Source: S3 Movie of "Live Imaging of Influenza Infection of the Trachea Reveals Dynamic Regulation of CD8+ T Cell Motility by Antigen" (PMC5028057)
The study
The authors image the surgically exposed trachea of living, anaesthetised, ventilated and warmed mice by multiphoton microscopy, through the tissue between the cartilage rings, and measure how virus-specific CD8+ T cells move on different days after influenza infection.

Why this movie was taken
It is the day 7 example in a series of extended-focus movies used to calculate motility parameters. C57BL/6 mice received OT-I CD8+ T cells expressing GFP (green), then intranasal X31-OVA-I influenza virus carrying the OVA peptide these cells recognise. No blocking antibody is mentioned for this movie. Grey-white is most likely second harmonic signal from the outer collagen sheath, as in related movies. The stated point of view is from inside the trachea, peering through. Single view in a 3D box after a "DAY 7" title card. Scale bar 100 µm. A colour bar is labelled "Time", without values; frame interval and duration are not stated.

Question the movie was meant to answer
How do the CD8+ T cells move in the infected trachea on day 7: how fast, how far, how straight, and do any stop?

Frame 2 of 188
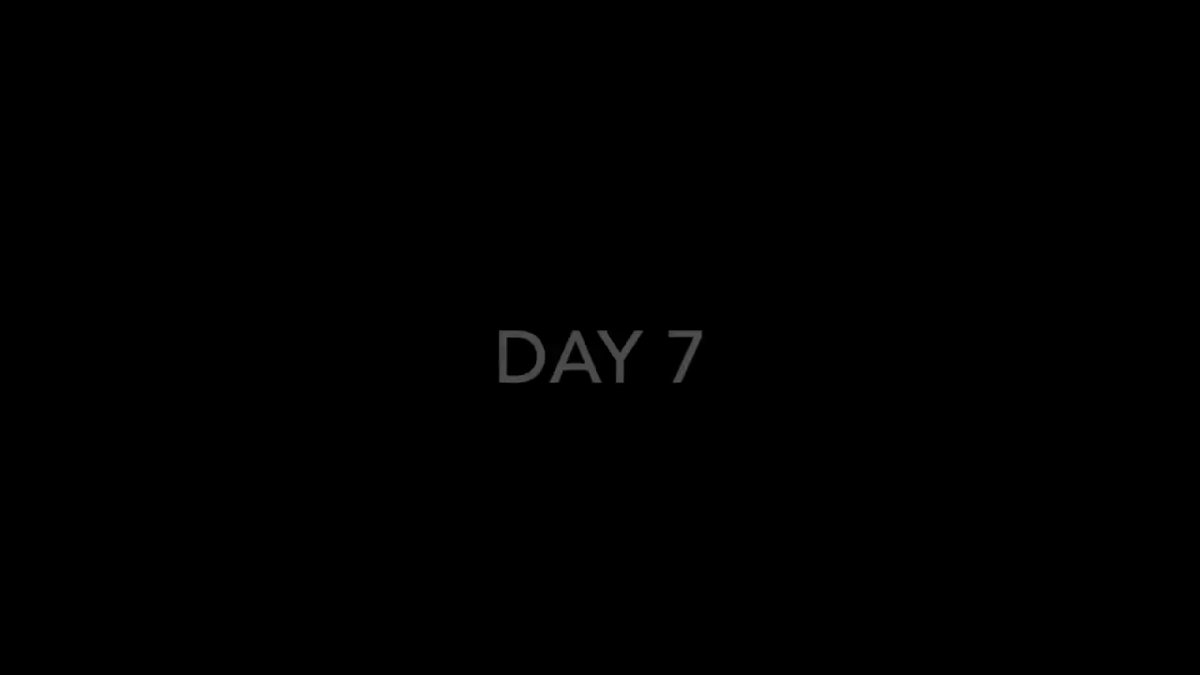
The mouse trachea is a tube lined by ciliated and secretory epithelium, which influenza infects, resting on a basement membrane and a lamina propria of collagen, vessels and fibroblasts, with cartilage rings and a fibrous sheath outside. CD8+ T cells clear the virus. After priming in draining lymph nodes, they multiply, leave the blood through inflamed venules and crawl through the airway wall, sampling cells with their T cell receptors. A lymphocyte crawls by pushing actin at its front and contracting myosin at its rear; receptor engagement by peptide on MHC class I can raise calcium and act as a stop signal, so speed and straightness reflect the balance between searching and engaging targets. Here the transferred OT-I cells carry GFP and recognise the OVA peptide (SIINFEKL, on H-2Kb) that the virus brings with it, so the tracks should show how virus-specific effectors search and whether they arrest.

No cells or tissue are visible yet: the "DAY 7" card gives only the stage of infection. In mouse influenza generally, effector CD8+ T cells are accumulating in the airways around this day while virus is falling, so I expect many motile cells, perhaps with some pausing at remaining antigen, but this frame cannot show either.

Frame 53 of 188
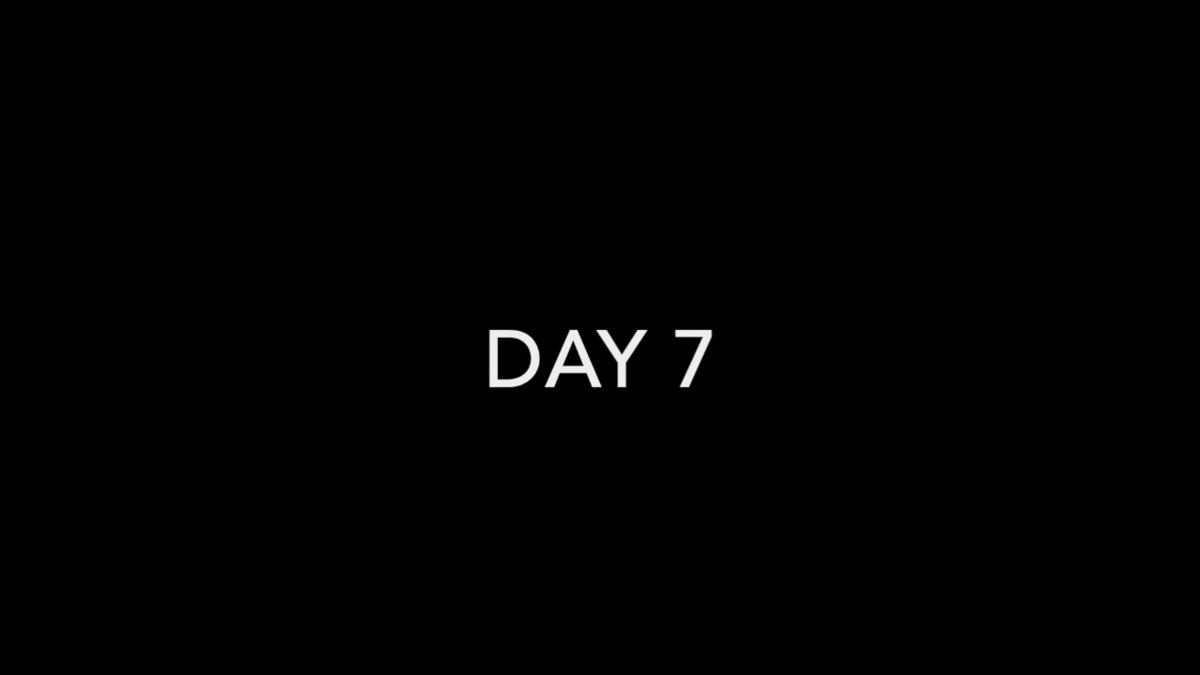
The T cells and the airway wall are still out of view: only the day 7 title card has been shown, so this stretch says nothing yet about how the OT-I cells move, and no biological time can be read from it.

When the tissue appears, the useful test will be whether individual GFP-positive cells keep their motility or hold one place. A cell that rounds up and stays put would fit T cell receptor engagement with a peptide-bearing cell, though adhesion or confinement in dense matrix could also hold it. A cell that stays elongated and keeps changing position would fit continued search. GFP marks the transferred cells but does not report receptor signalling or killing, so any arrest seen here could only suggest antigen contact.

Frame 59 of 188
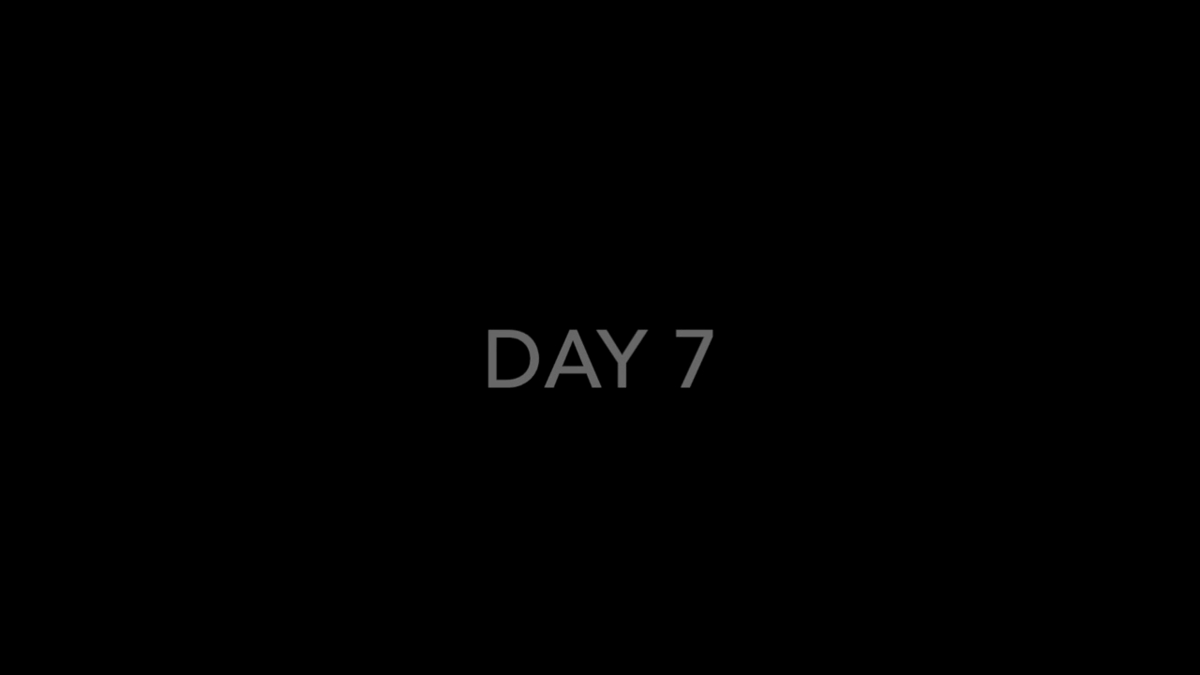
The OT-I cells and the tracheal wall are still unseen: the day 7 title is only fading out, so nothing about T cell movement, numbers or arrest can be read from this interval.

One point is worth having in mind before the tissue appears. The extended-focus view collapses depth, so a T cell crawling between the epithelium and the outer collagen sheath would look slower than it is, or even stopped, while two cells at different depths could seem to touch. A cell that leaves the imaged volume would vanish without dying. The wall also moves with ventilation and heartbeat in a living mouse, so a shift shared by all the cells and the collagen would be tissue motion; only displacement relative to the collagen and to neighbouring cells would count as crawling.

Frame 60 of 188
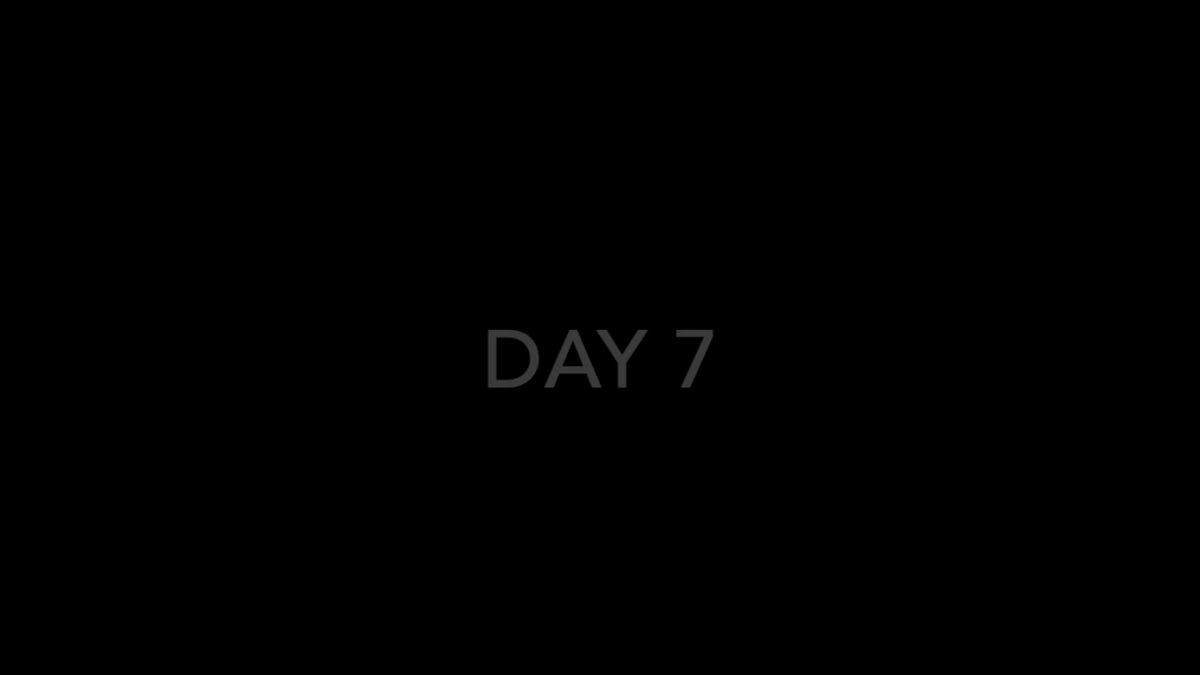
The OT-I cells and airway wall remain out of view: the day 7 title only fades further, and even brightening the frame reveals no GFP-positive cell or collagen behind it, so this interval adds nothing about T cell motility.

When the cells do appear, their paths should be read against the tissue they crawl through. In other inflamed tissues effector T cells mostly wander without an obvious overall direction, while matrix and chemokines tune them: matrix fibres can offer footholds, and in the Toxoplasma-infected brain blocking CXCL10 slowed CD8+ T cells without changing the pattern of their walk. In the influenza-infected trachea itself, crawling neutrophils leave CXCL12-rich membrane fragments that appear to guide CD8+ effectors (PMC5063845). A straight track here could therefore reflect guidance as well as persistent actin-driven polarity, while a tight, turning track could mean local searching around infected epithelium or simply a confined space. The movie labels neither infected cells, neutrophils nor chemokines, so track shape alone will not separate these causes.

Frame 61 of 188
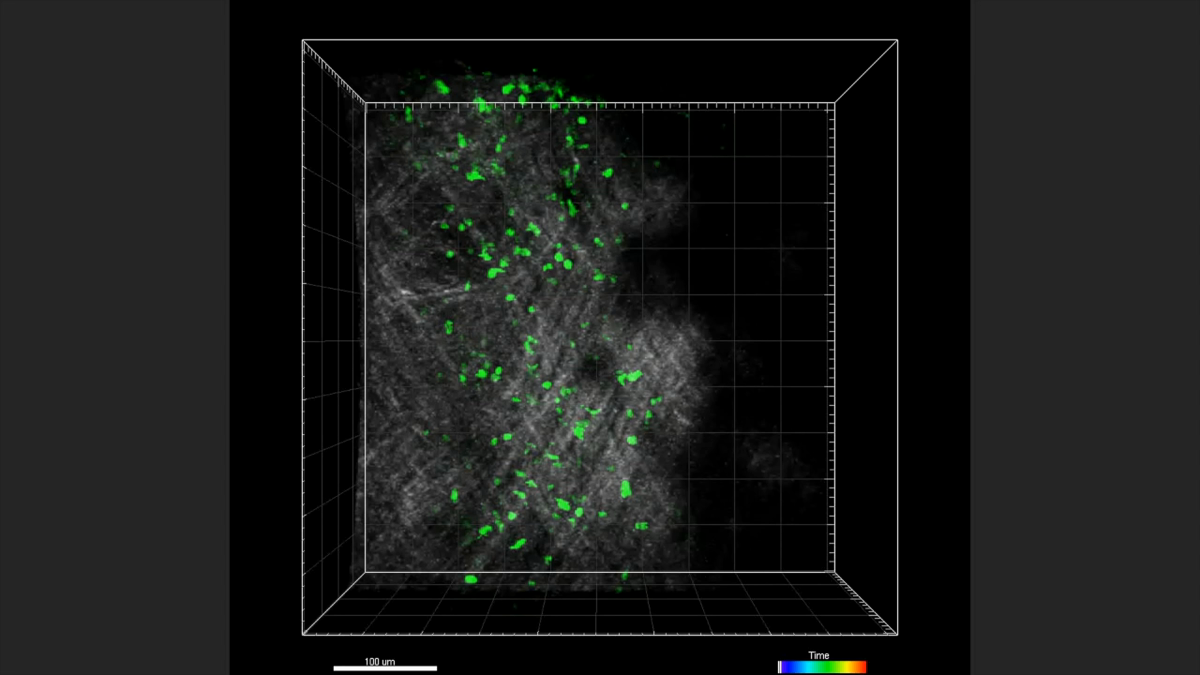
The virus-specific CD8+ T cells have already entered the tracheal wall in large numbers by day 7: about 80 separate GFP-positive outlines are scattered across a tissue patch a few hundred micrometres wide. This fits priming, expansion and recruitment having happened before imaging began. Most are roughly 10 µm across. Some are compact, while others are elongated or irregular, as crawling lymphocytes often are, and a few form small groups that may be touching or merely overlapping in depth.

From inside the trachea they appear against a meshwork of fibres, probably the outer collagen sheath seen by second harmonic signal. They do not lie within it: a rotated view of this same field (S9) places most of them in a layer several cells thick on the luminal side of the sheath, and in another day 7 trachea (S1) blood vessels run between the sheath and the T cells. They are therefore probably in the lamina propria or epithelium, though neither is labelled. The side lacking both collagen signal and cells may be where the curved wall leaves the imaged volume, so it need not be a zone T cells avoid. This first view shows shape and distribution, not speed or arrest; a rounded cell here may still be moving.

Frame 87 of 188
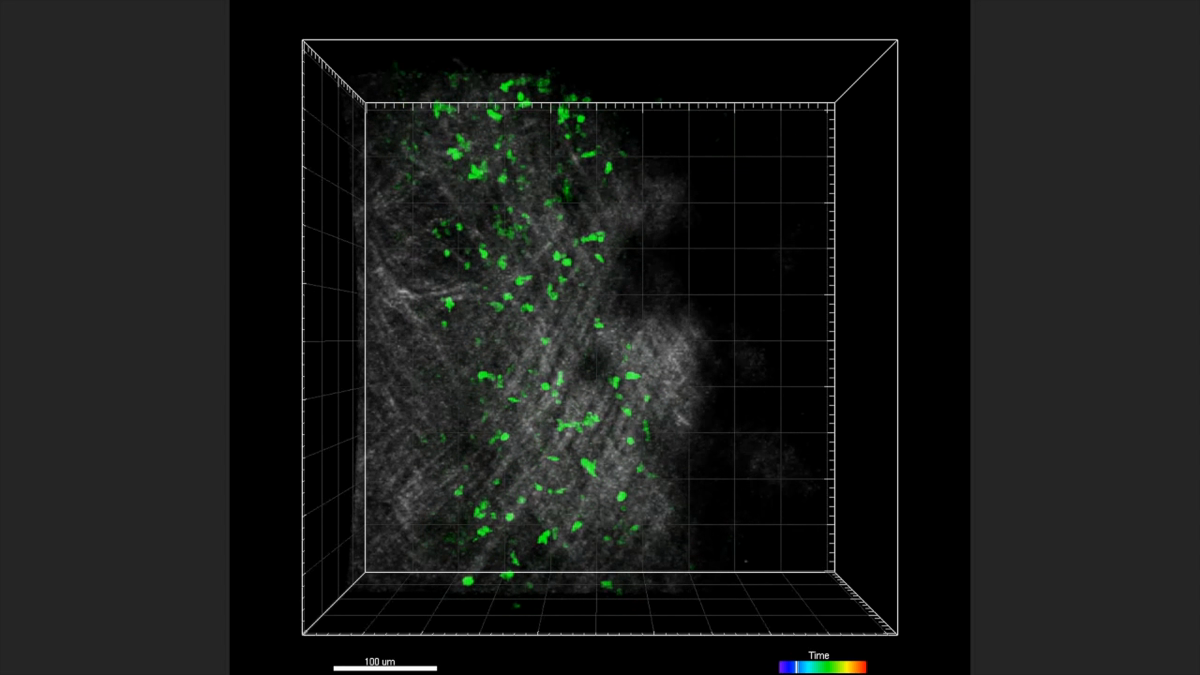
The OT-I population is mixed: many cells crawl and reshape, while a large minority, at least a third of the outlines, stay within about a cell width. The collagen drifts by only a micrometre or two, so the rearrangement is crawling rather than tissue motion. The clearest traveller is a large cell in the lower part of the patch. It starts against a compact cell, pulls away from it and crawls about 40 µm, going from bent to straight and elongated. This fits actin-driven protrusion and rear contraction during search.

The compact cell it leaves does not move, nor does another above it, nor does either member of a close pair in the middle of the patch. The same spot can thus hold one cell and release its neighbour. Some holding cells change outline, so they appear to be probing rather than inert. Antigen contact could hold them, but so could adhesion, tight matrix, poor health or travel in depth. A row of signal below the dark gap may be several cells touching or overlapping in depth. The time bar advances without values, so speed cannot be given.

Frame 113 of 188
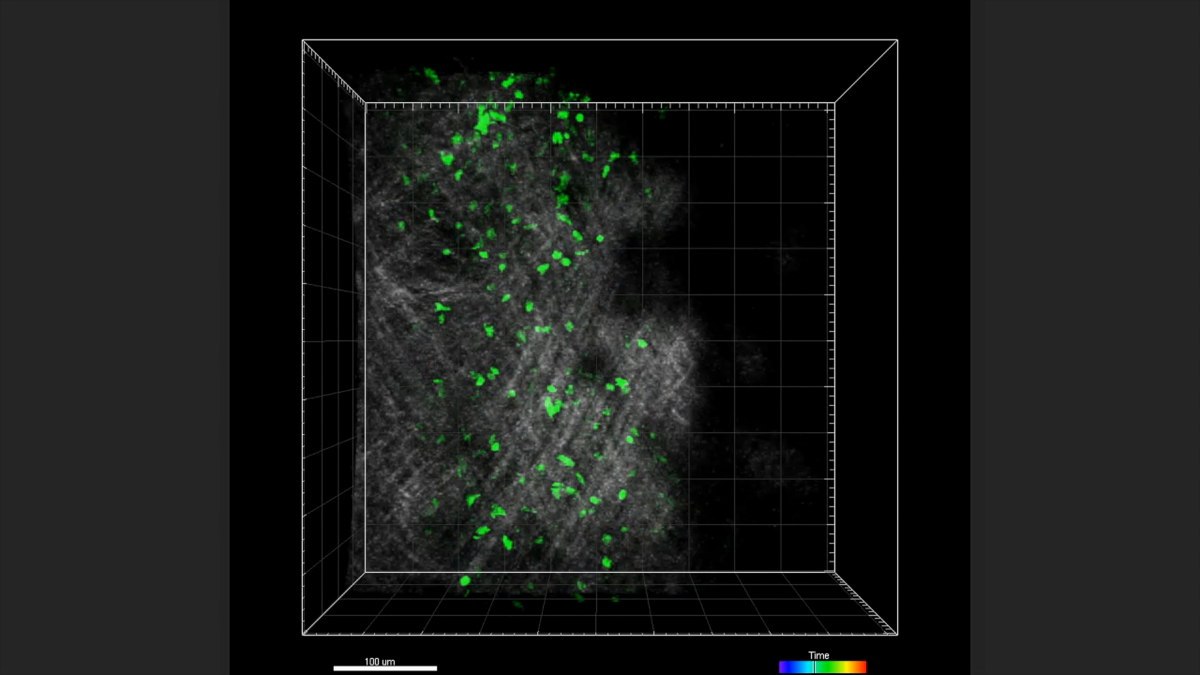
The OT-I cells now show how differently two neighbours can behave in the same tissue. Above the lower part of the patch, the large cell noted earlier crawls steadily about 70 µm toward the middle, switching among elongated, notched and compact outlines, as expected for repeated protrusion and rear contraction. At about 20 by 12 µm it could even be two cells travelling together. Its path crosses the line of the collagen fibres, but most T cells lie on the luminal side of that sheath in the side view (S9), so the crossing says little about guidance by fibres the cell may not be touching. Meanwhile both cells of the close pair in the middle stay together in place, against a nearly still matrix.

Pausing is not always lasting: a cell just above the dark gap barely moves at first, then accelerates away over roughly 45 µm. Its release could follow loss of an antigen contact, or escape from adhesion or confinement. The row below the gap has broken up, which favours passing neighbours or brief overlap over a stable cluster. A larger bright group has gathered at the upper edge, probably several cells meeting or overlapping in depth.

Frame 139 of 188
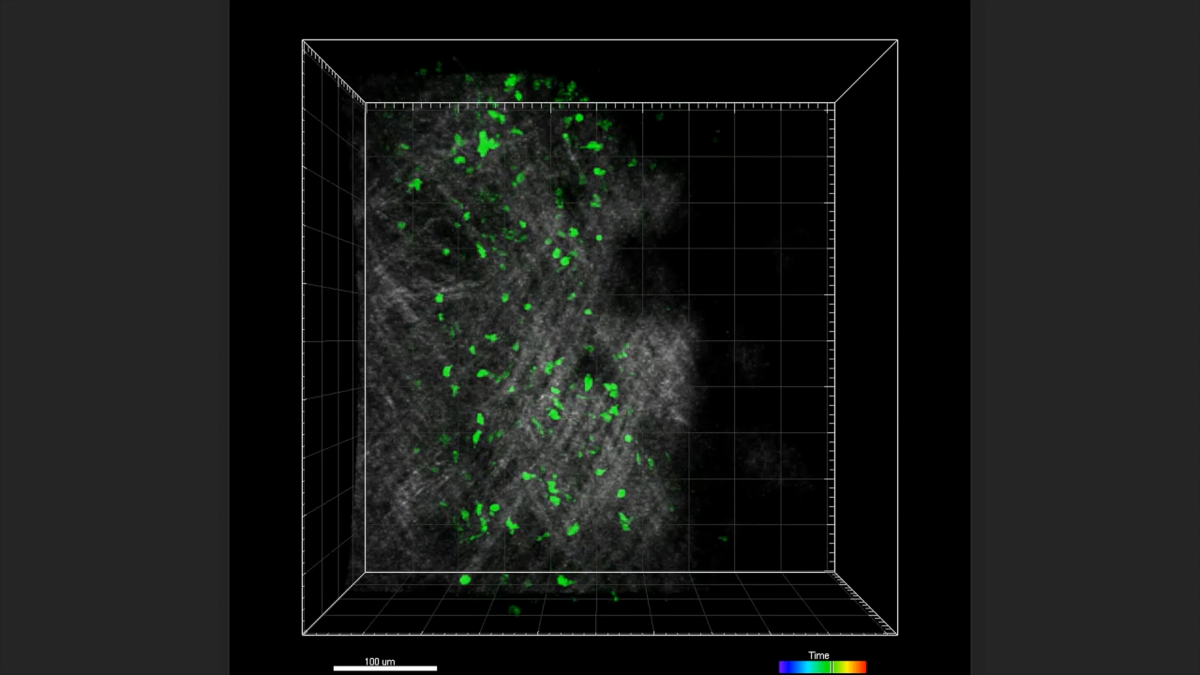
The OT-I cells keep mixing search with holding. The close pair in the middle is still in place, as are a compact cell just above it toward the tissue edge, two below the dark gap and another at the lower margin. With so many neighbours moving, these are long-lived holds rather than brief pauses, though antigen contact, adhesion and confinement remain possible.

The large crawling cell seems to join neighbours in a bright cluster below the dark gap. The cluster then drifts across and separates, and one body ends about 40 µm further on, at the gap's lower edge. That body has only about half the area of the original crawler, so it may be one member of a former doublet or a different cell. A column of cells higher up also disperses, leaving empty a second dark gap in the collagen that they had overlain, so most groupings look like passing encounters.

The bright group near the upper edge is different: it stays together while shifting roughly 25 µm deeper into the patch, reshaping as it goes. Because the nearby cells that hold stay fixed, this is probably crawling, by touching cells or overlapping ones. The collagen keeps its pattern, so tissue movement explains little of this.

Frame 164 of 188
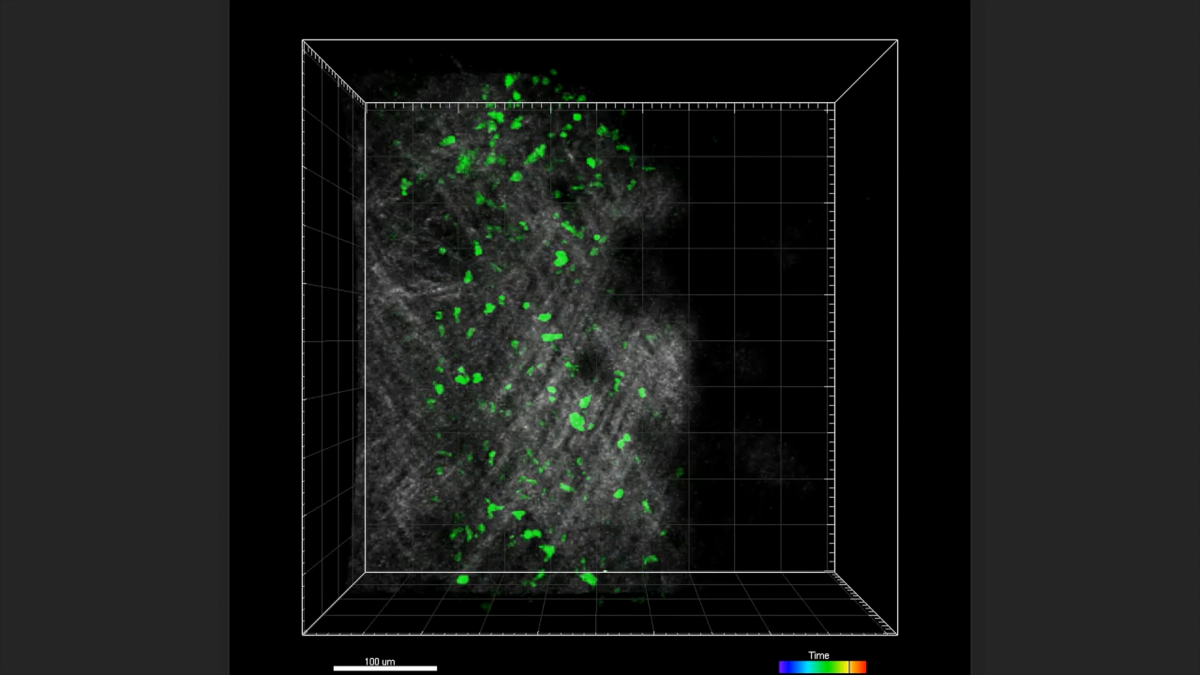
The OT-I cells keep breaking up and rebuilding their groups while a minority stay put. The bright upper group, which I had set apart for staying together, now stretches, regathers and finally disperses into separate cells, so it too was a temporary gathering, longer-lived than most. Meanwhile the cell at the lower edge of the dark gap crawls along its flank for about 55 µm, elongating and turning as it goes, so its polarity seems to persist while its heading adjusts.

The close pair in the middle remains in place, but it is not inert: the two outlines repeatedly touch and part, and by the end merge into one lobed body, which suggests close contact or overlap. The compact cells below the gap and at the lower margin also hold. Below the gap, small cells come together until two neighbouring bodies join into one bright body of about 19 by 13 µm. Its area matches the sum of those two, so it is probably touching or stacked cells rather than one that has grown. Convergence could reflect local antigen or chemokine, or chance crowding. The collagen drifts only about 2 µm, so these movements are crawling.

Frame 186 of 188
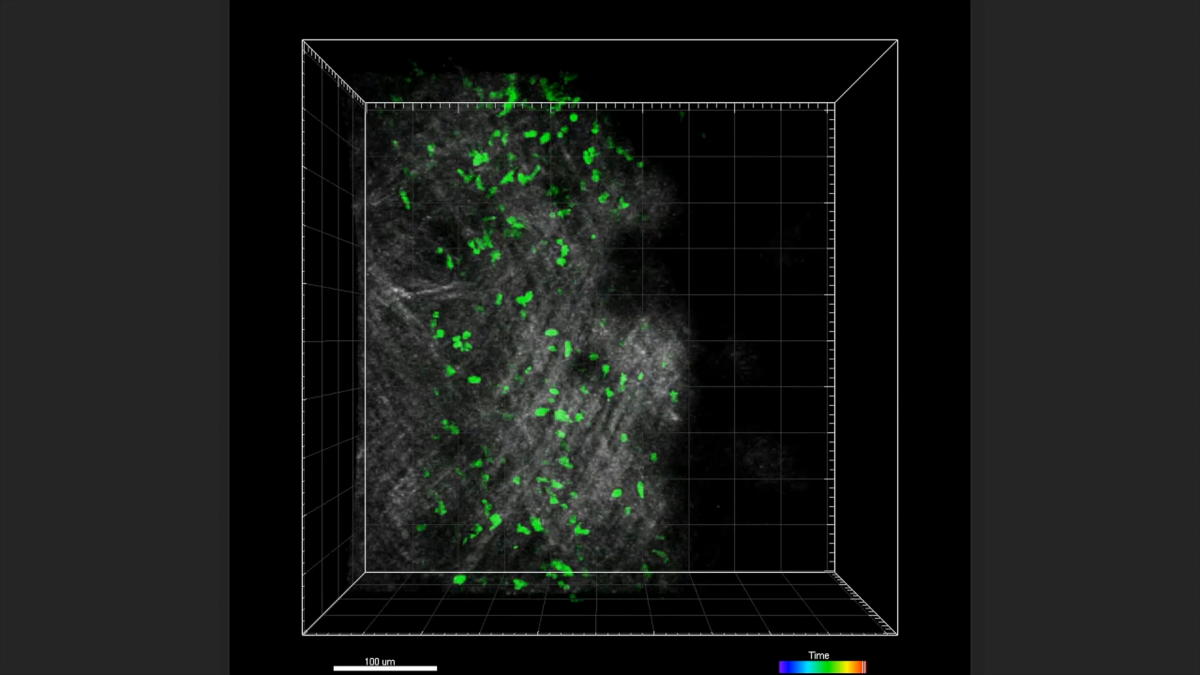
Most OT-I cells are still crawling at the end, and a minority are held in place. The large bright body below the dark gap meets a neighbour, and the two draw out together to about 40 µm, roughly along the line of the collagen fibres, then resolve into several smaller cells. It was thus a passing gathering. The alignment could hint at matrix guidance, but the sheath lies mostly at another depth. Meanwhile a new knot of about four cells forms at mid-height on the side of the patch away from the gap, and others cluster and loosen near the upper edge, so contacts form and dissolve without one lasting focus.

The close pair in the middle is less constant than it looked. A third outline appears beside it and leaves, the upper member elongates and ends about 10 µm to the other side, and only the lower cell clearly holds; whether its partner is the original cell is uncertain. Compact cells below the gap and at the lower margin also hold, moving only with a slow tissue drift. By day 7, then, continued search coexists with prolonged arrest in about ten compact cells, a noticeable minority of roughly 80 outlines. Whether antigen causes that arrest stays open, since neither antigen nor TCR signalling is reported; speed and straightness need the missing frame interval and 3D tracks.

